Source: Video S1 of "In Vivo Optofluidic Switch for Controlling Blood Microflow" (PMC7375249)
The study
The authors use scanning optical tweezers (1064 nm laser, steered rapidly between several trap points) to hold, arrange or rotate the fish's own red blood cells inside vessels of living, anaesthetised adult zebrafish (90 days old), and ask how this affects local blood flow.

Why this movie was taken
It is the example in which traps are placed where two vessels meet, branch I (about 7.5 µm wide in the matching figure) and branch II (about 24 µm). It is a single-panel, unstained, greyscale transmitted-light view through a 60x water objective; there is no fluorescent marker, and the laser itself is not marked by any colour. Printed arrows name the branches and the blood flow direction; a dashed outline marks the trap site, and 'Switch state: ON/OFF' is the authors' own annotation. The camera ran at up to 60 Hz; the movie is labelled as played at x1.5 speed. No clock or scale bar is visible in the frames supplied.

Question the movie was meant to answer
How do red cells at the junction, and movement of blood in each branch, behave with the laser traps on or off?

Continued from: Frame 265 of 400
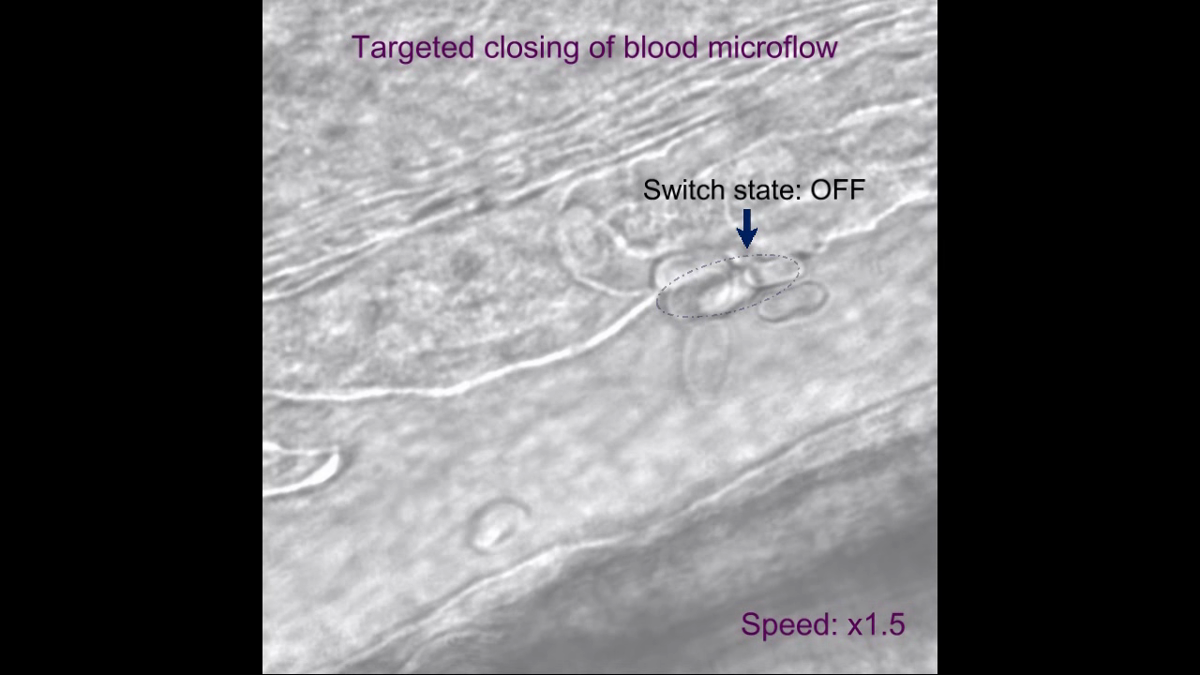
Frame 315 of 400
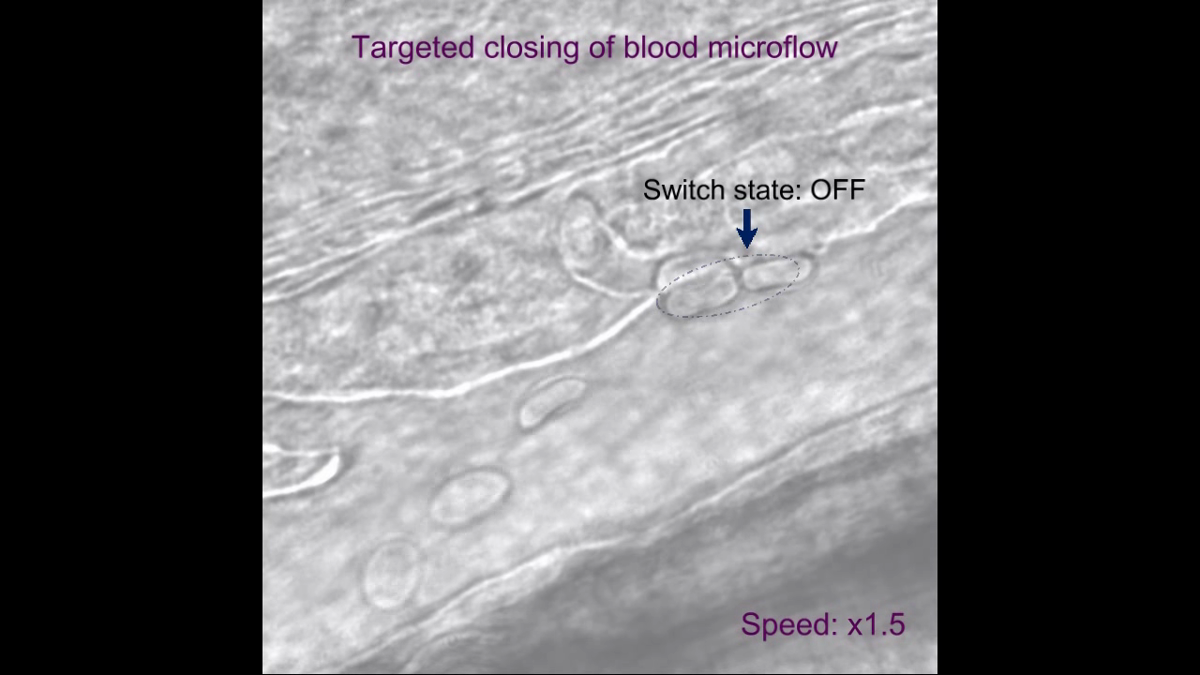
The plug keeps branch I closed to red cells, but it is losing cells at its downstream end and being remade, so the steadiness of the last interval was temporary. First the end cell slides past the trap outline along the branch II wall and disappears, and the bright cell behind takes its place, uncovering a pale cell that had probably overlapped it at another depth. The bright cell then slides out too, leaving a gap, and the pale cell steps forward from the spur side. The spur-side part of the outline looks empty for a time, with a cell still behind it on the branch I side, before a cell fills it again.

The replacement almost certainly comes from branch II: a free cell meets the spur-side part of the outline, and in the next image a cell lies held there, while the stacked cell and the bend cell keep their places. In zebrafish larvae a trap can likewise catch a red cell from a vein almost instantly and hold it against the full flow (PMC4802177). These losses therefore do not show branch I creeping forward. The cell in the bend becomes narrower but never leaves, so it is probably turning in place. No red cell escapes even while the gap is open, so the stacked cell itself seems to obstruct the mouth. Branch II keeps exchanging free cells, so its flow persists.

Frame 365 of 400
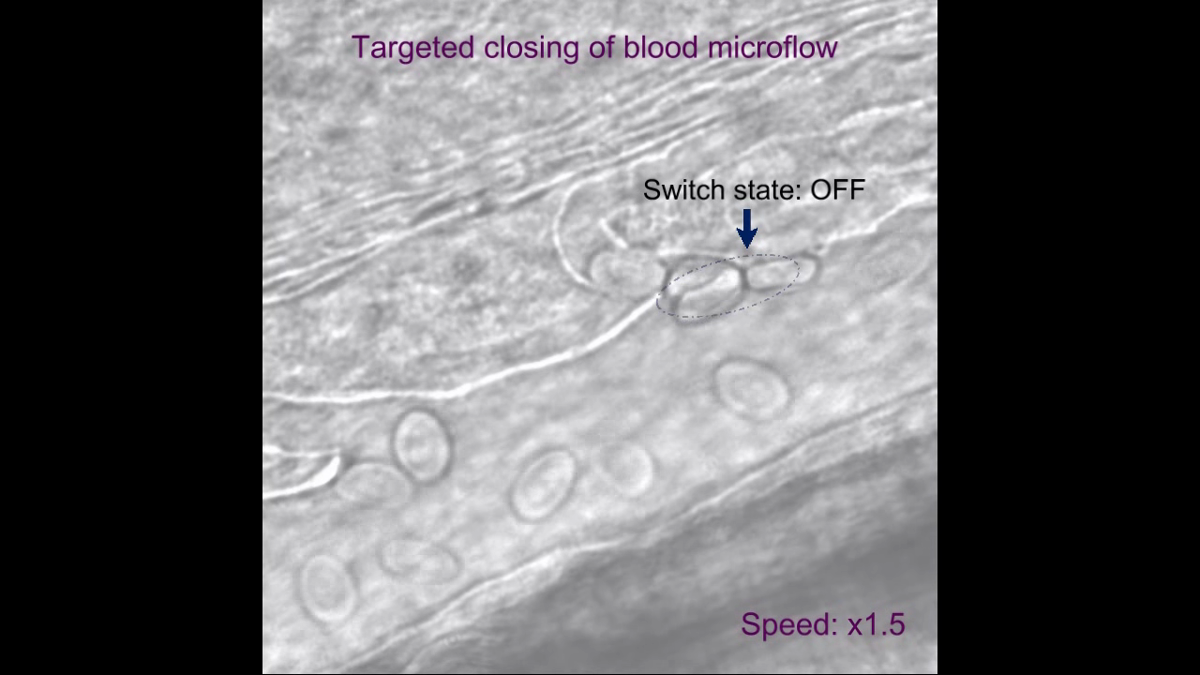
The plug holds through most of this interval, then branch I advances behind it, so the branch is nearly but not fully stalled. At first the narrow-profiled red cell stays in the bend and the held chain barely changes. Late on, a broader cell lies lower in the bend, then directly behind the plug, leaving the bend clear. These are probably the same cell, turning face-on as it advances.

No held cell is seen to leave, so this cell did not simply replace one that was shed. For it to close the gap, the plasma ahead of it probably leaked through the plug or slipped back around it, the best evidence yet for seepage. As it arrives, the chain shifts slightly downstream and the spur-side cells change their overlap, probably pushed from behind, though trap adjustment is possible.

Branch II keeps carrying free cells, sparse at first and then in clusters. One touches the plug and is soon gone, again passing rather than captured.

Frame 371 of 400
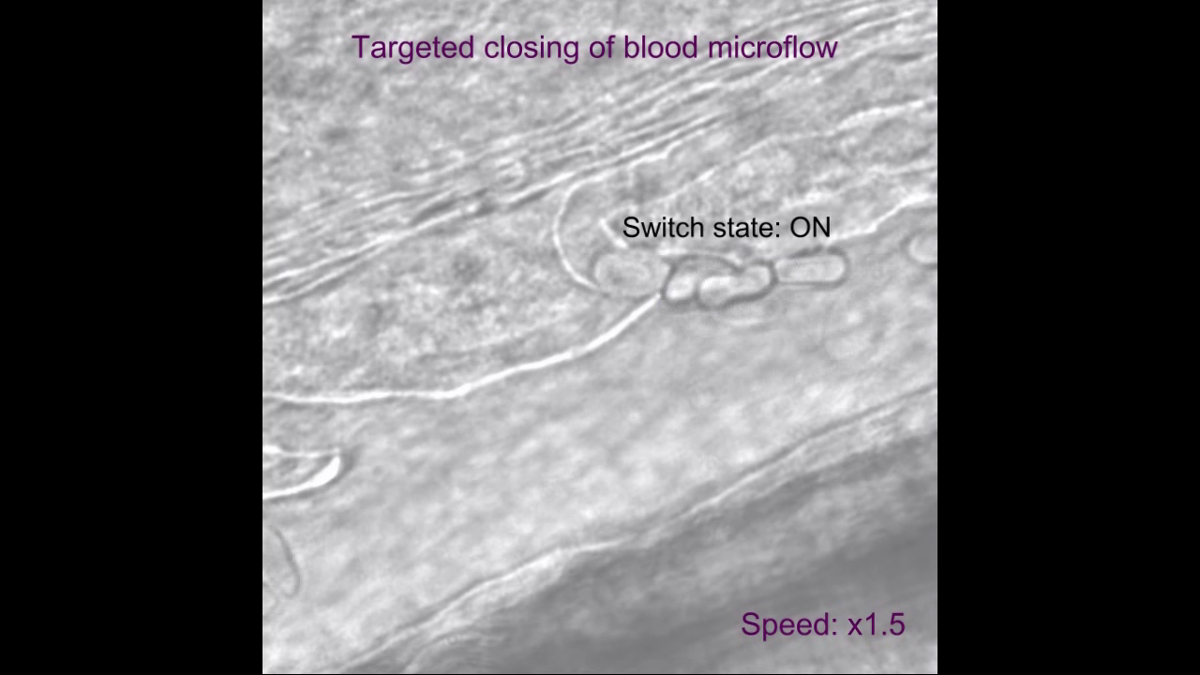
The plug begins to loosen as the authors mark the switch back to "ON", but branch I has not yet visibly reopened. The held red cells stay almost still at first. Then the end cell slides downstream along the branch II wall and the overlapping middle cell follows, exposing more of the spur-side cell: the stack spreads into a longer chain. Drag from branch II and pressure from branch I probably pull and push it apart as optical restraint weakens. Because the sliding starts before the label changes, the label may lag the release, or this may begin as ordinary slippage.

With the trap outline gone, the chain still spans the mouth and the rounded cell behind it has barely moved. "ON" here therefore marks release, not restored flow; contact between cells and wall may briefly delay clearance. In branch II, a dense group passes, with one cell apparently lingering beside the plug, probably slowed there, though a pulse-related slowing could contribute.

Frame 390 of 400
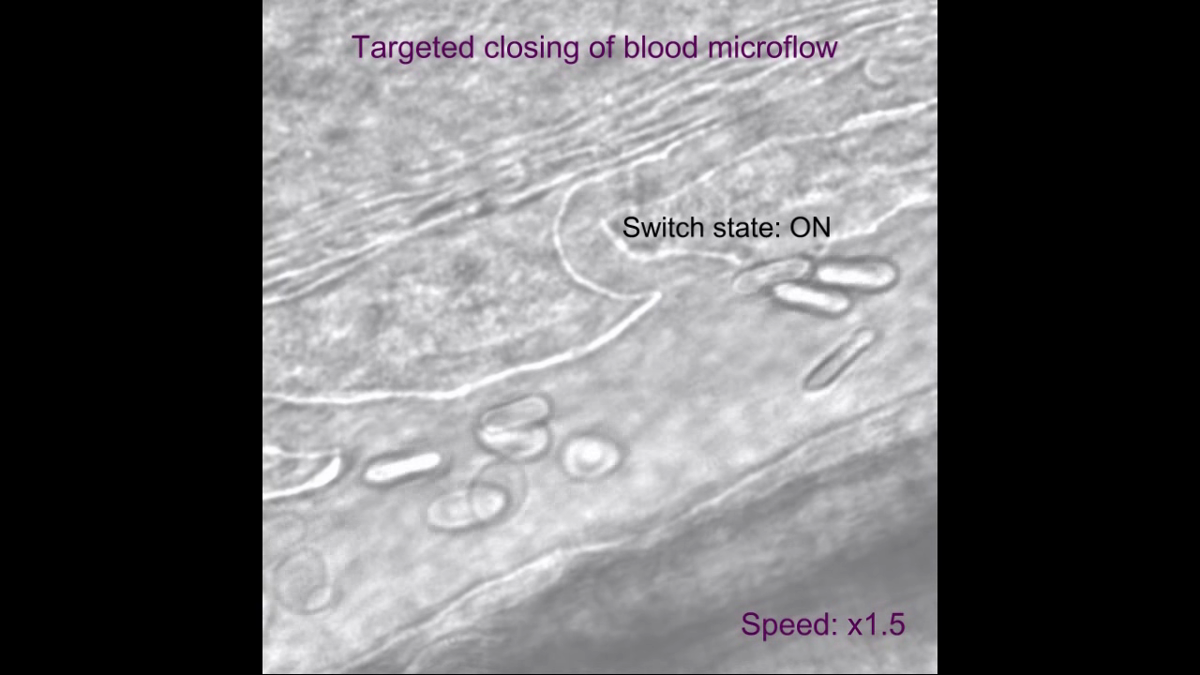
Branch I reopens as the red cells of the plug are swept out of its mouth. Within a few frames the chain and the rounded cell behind it swing out as an upright bundle and are carried off along branch II, so any delay from cell contact was brief. New cells follow at once: one lies in the mouth, then turns outside while another fills the bend, and both then stand edge-on just downstream. They are therefore branch I's next arrivals rather than remnants of the plug, and they show that the branch again drains into branch II. This second clearance after release strengthens the case that the blockage was optical and reversible.

A later cell from branch I comes to rest at the downstream lip and stays there while two more cross the bend and pass around it. It lingers probably because of slow wall flow or brief endothelial contact, and it was not one of the cells in the held chain. Pulse slowing alone cannot explain this: a rounded, granular cell, possibly a leukocyte, advances steadily along branch II's opposite wall meanwhile.

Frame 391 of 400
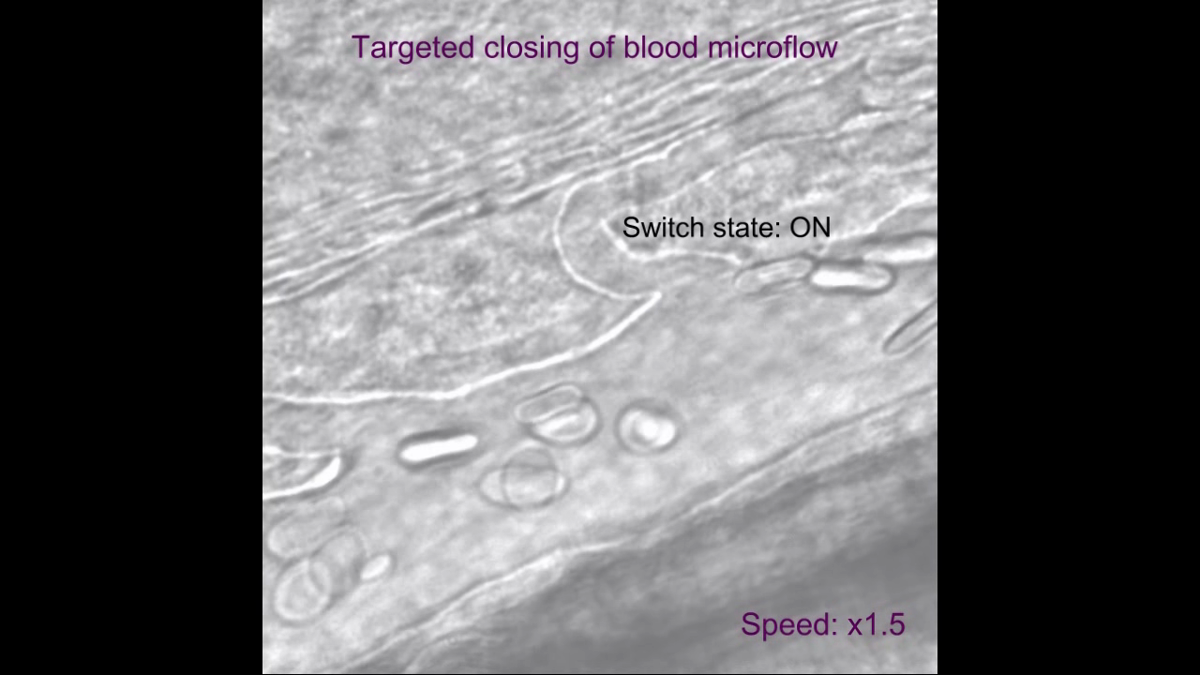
Branch II shows its flow profile in this single short step, because its red cells move far enough to follow but not so far that they are lost. The cells nearer mid-vessel advance about two-thirds of a cell length, while one closer to the branch I side moves about half a length, as expected where plasma drags on the endothelial wall. An oval cell also slides across the outline of a rounder one without either being displaced, so the two probably travel at different depths and speeds.

The cell at the downstream lip of branch I hardly moves, while the two edge-on cells just beside it appear to advance by about half a cell length or more. Such a sharp contrast favours brief contact with the endothelium, or a position very close to the wall, over generally slow flow there. That cell does not block the mouth. Branch I's bend and mouth stay free of red cells, so this step neither adds to nor weakens the evidence for its drainage.

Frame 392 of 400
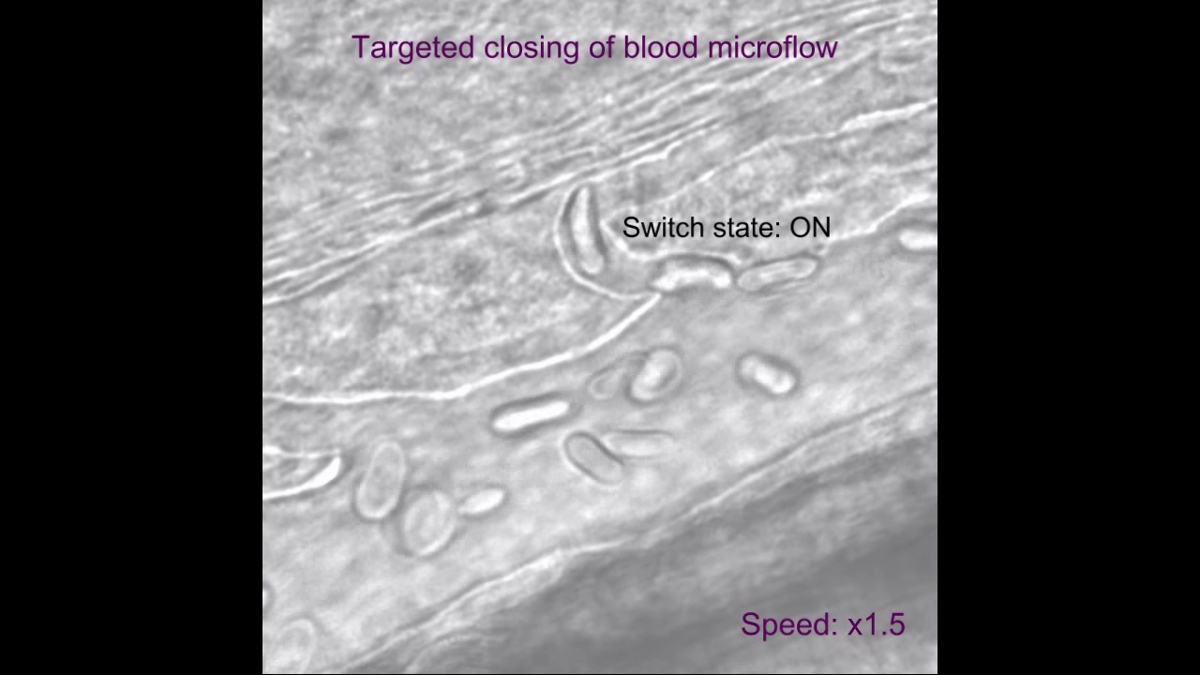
Branch I delivers red cells again: in one short step its empty bend and mouth gain one cell each. None of the branch II cells that can be followed turns toward the mouth, so both almost certainly came from upstream in branch I. This is the clearest evidence yet that it drains into branch II after release. The leading cell must have crossed the whole bend within the step, and arrival in pairs fits intermittent supply. The bend cell curves along the wall, while the mouth cell bows around the lip, both probably deforming to fit.

The lip cell again hardly moves, although the edge-on cells beyond it have moved on, strengthening the case for wall contact. The mouth cell now lies almost end to end with it, so it may be slowed there, but one step cannot show a queue.

In branch II, cells advance roughly one to one and a half cell lengths, tumbling. The overlapping oval and rounder cells have separated, supporting different depths and speeds.

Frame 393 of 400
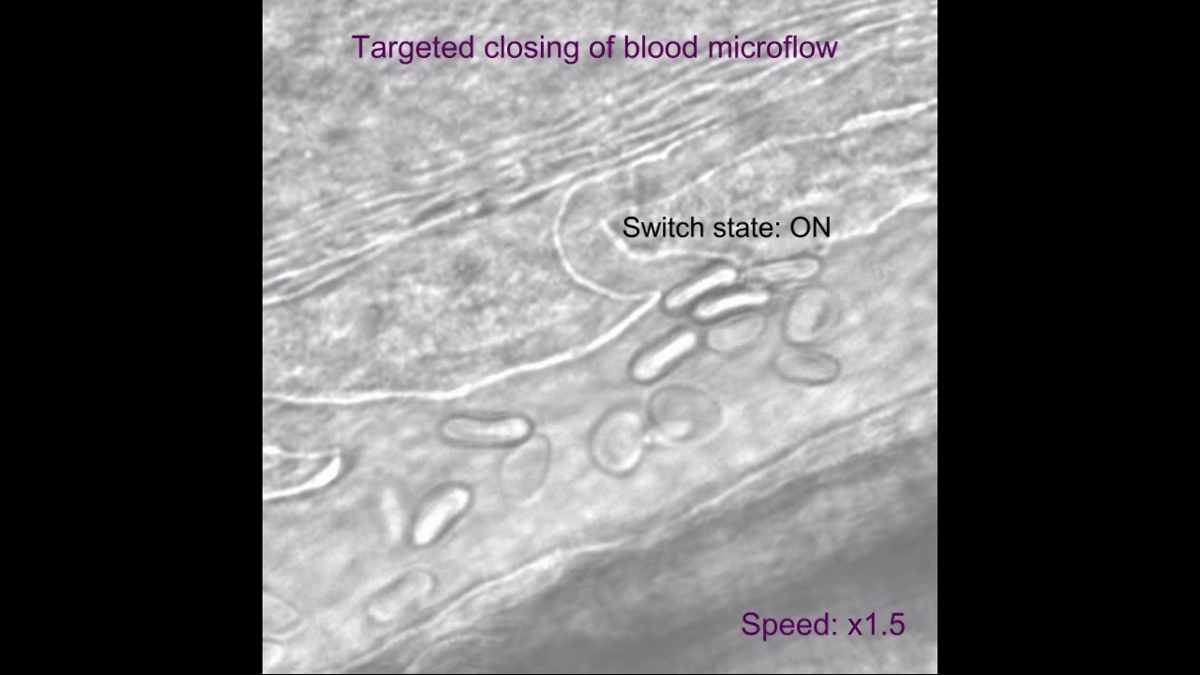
Branch I empties its pair of red cells toward branch II, where they briefly bunch up behind the cell at the lip. The bend is now clear and two edge-on cells lie side by side at the mouth. The leader has probably edged only about half a cell length into branch II, under the lip cell, while the follower crossed the bend and caught up. The lip cell has hardly moved, so it probably narrows the exit and makes the leader step around it. This supports the suspected slowing there, and shows that cells can crowd at this junction with no trap marked, although whether they jam is not yet known.

Curved in the branch, both cells are now nearly straight, consistent with elastic recoil of the membrane and cytoskeleton.

In branch II, cells that can probably be matched advance about two lengths, farthest near mid-vessel. This is more than in the last step, but the step also spans three camera intervals rather than two, so the speed is nearly unchanged and no heart pulse need be invoked.

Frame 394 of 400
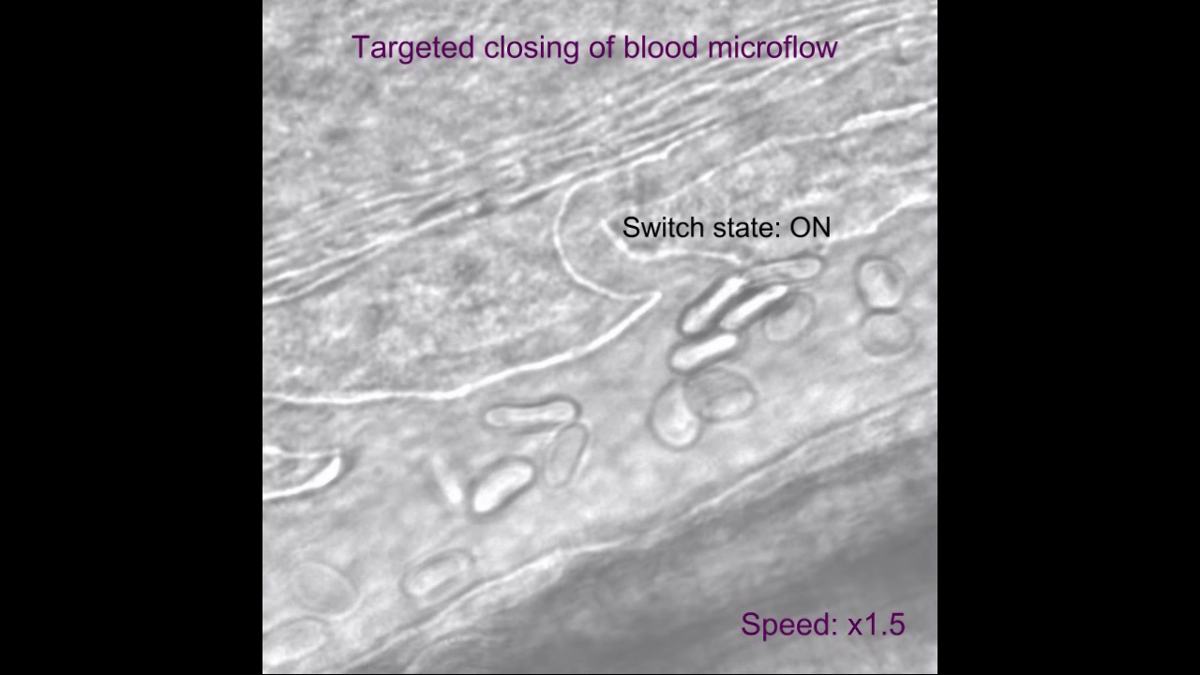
Branch I's two red cells stay crowded behind the lip cell but do not jam. Both shift about a quarter of a cell length and pivot: their trailing ends swing away from the spur into branch II, while their leading ends stay near the lip cell. Plasma pushing out of branch I, together with restraint at the lip, probably turns them. The mouth beside the spur is now clear, so this crowd, unlike the trapped chain, does not seal the opening, and the bend behind holds no stalled cells.

The merging stream feels the crowd too. An edge-on branch II cell comes up against the follower's trailing end, having moved only about half a length and turned flatter, probably through local shear or contact.

Branch II cells in mid-vessel advance about three-quarters to one length, while cells near both walls lag. This is less than in the last step only because the step is one camera interval instead of three; the speed itself has not fallen, so the slow progress of the crowd is local rather than part of a general slowing.

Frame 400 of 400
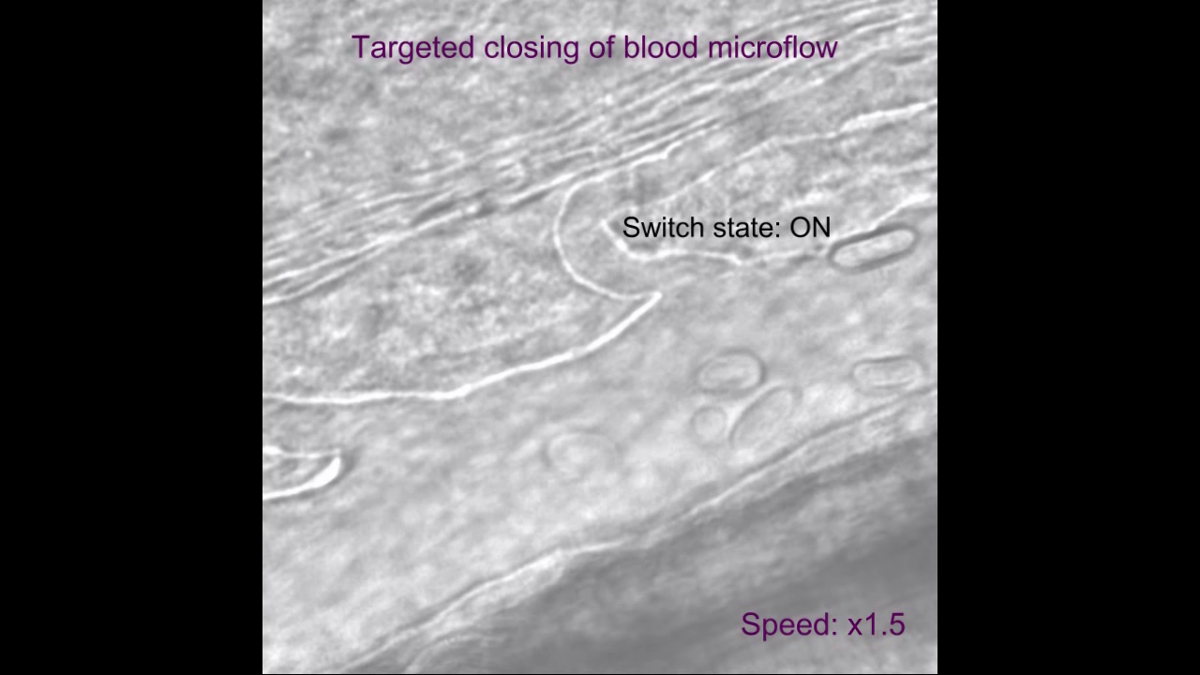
Branch I's exiting red cells tumble free of the crowd, and the lip cell itself then begins to slide away. First the cells swing almost upright, their wall-side ends held back near the lip while faster plasma carries their other ends downstream. By the next moment the knot has broken up, and a side-by-side pair, probably the two from branch I, lies farther along the same wall. The crowding was therefore brief and self-clearing, unlike the optically held plug.

The lip cell creeps only about one cell length in total, mostly late, tilting to follow the wall while other cells sweep past. Weak, slipping contact or very slow near-wall flow fits better than firm adhesion.

Branch II cells alternate between long and short advances because successive frames span one, two or three camera intervals in a repeating order, not because the flow pulses this fast. Allowing for that, they keep moving at roughly 0.7 to 1 cell length per interval. Branch I ends unobstructed but without visible red cells, consistent with intermittent supply, though plasma flow remains unseen.

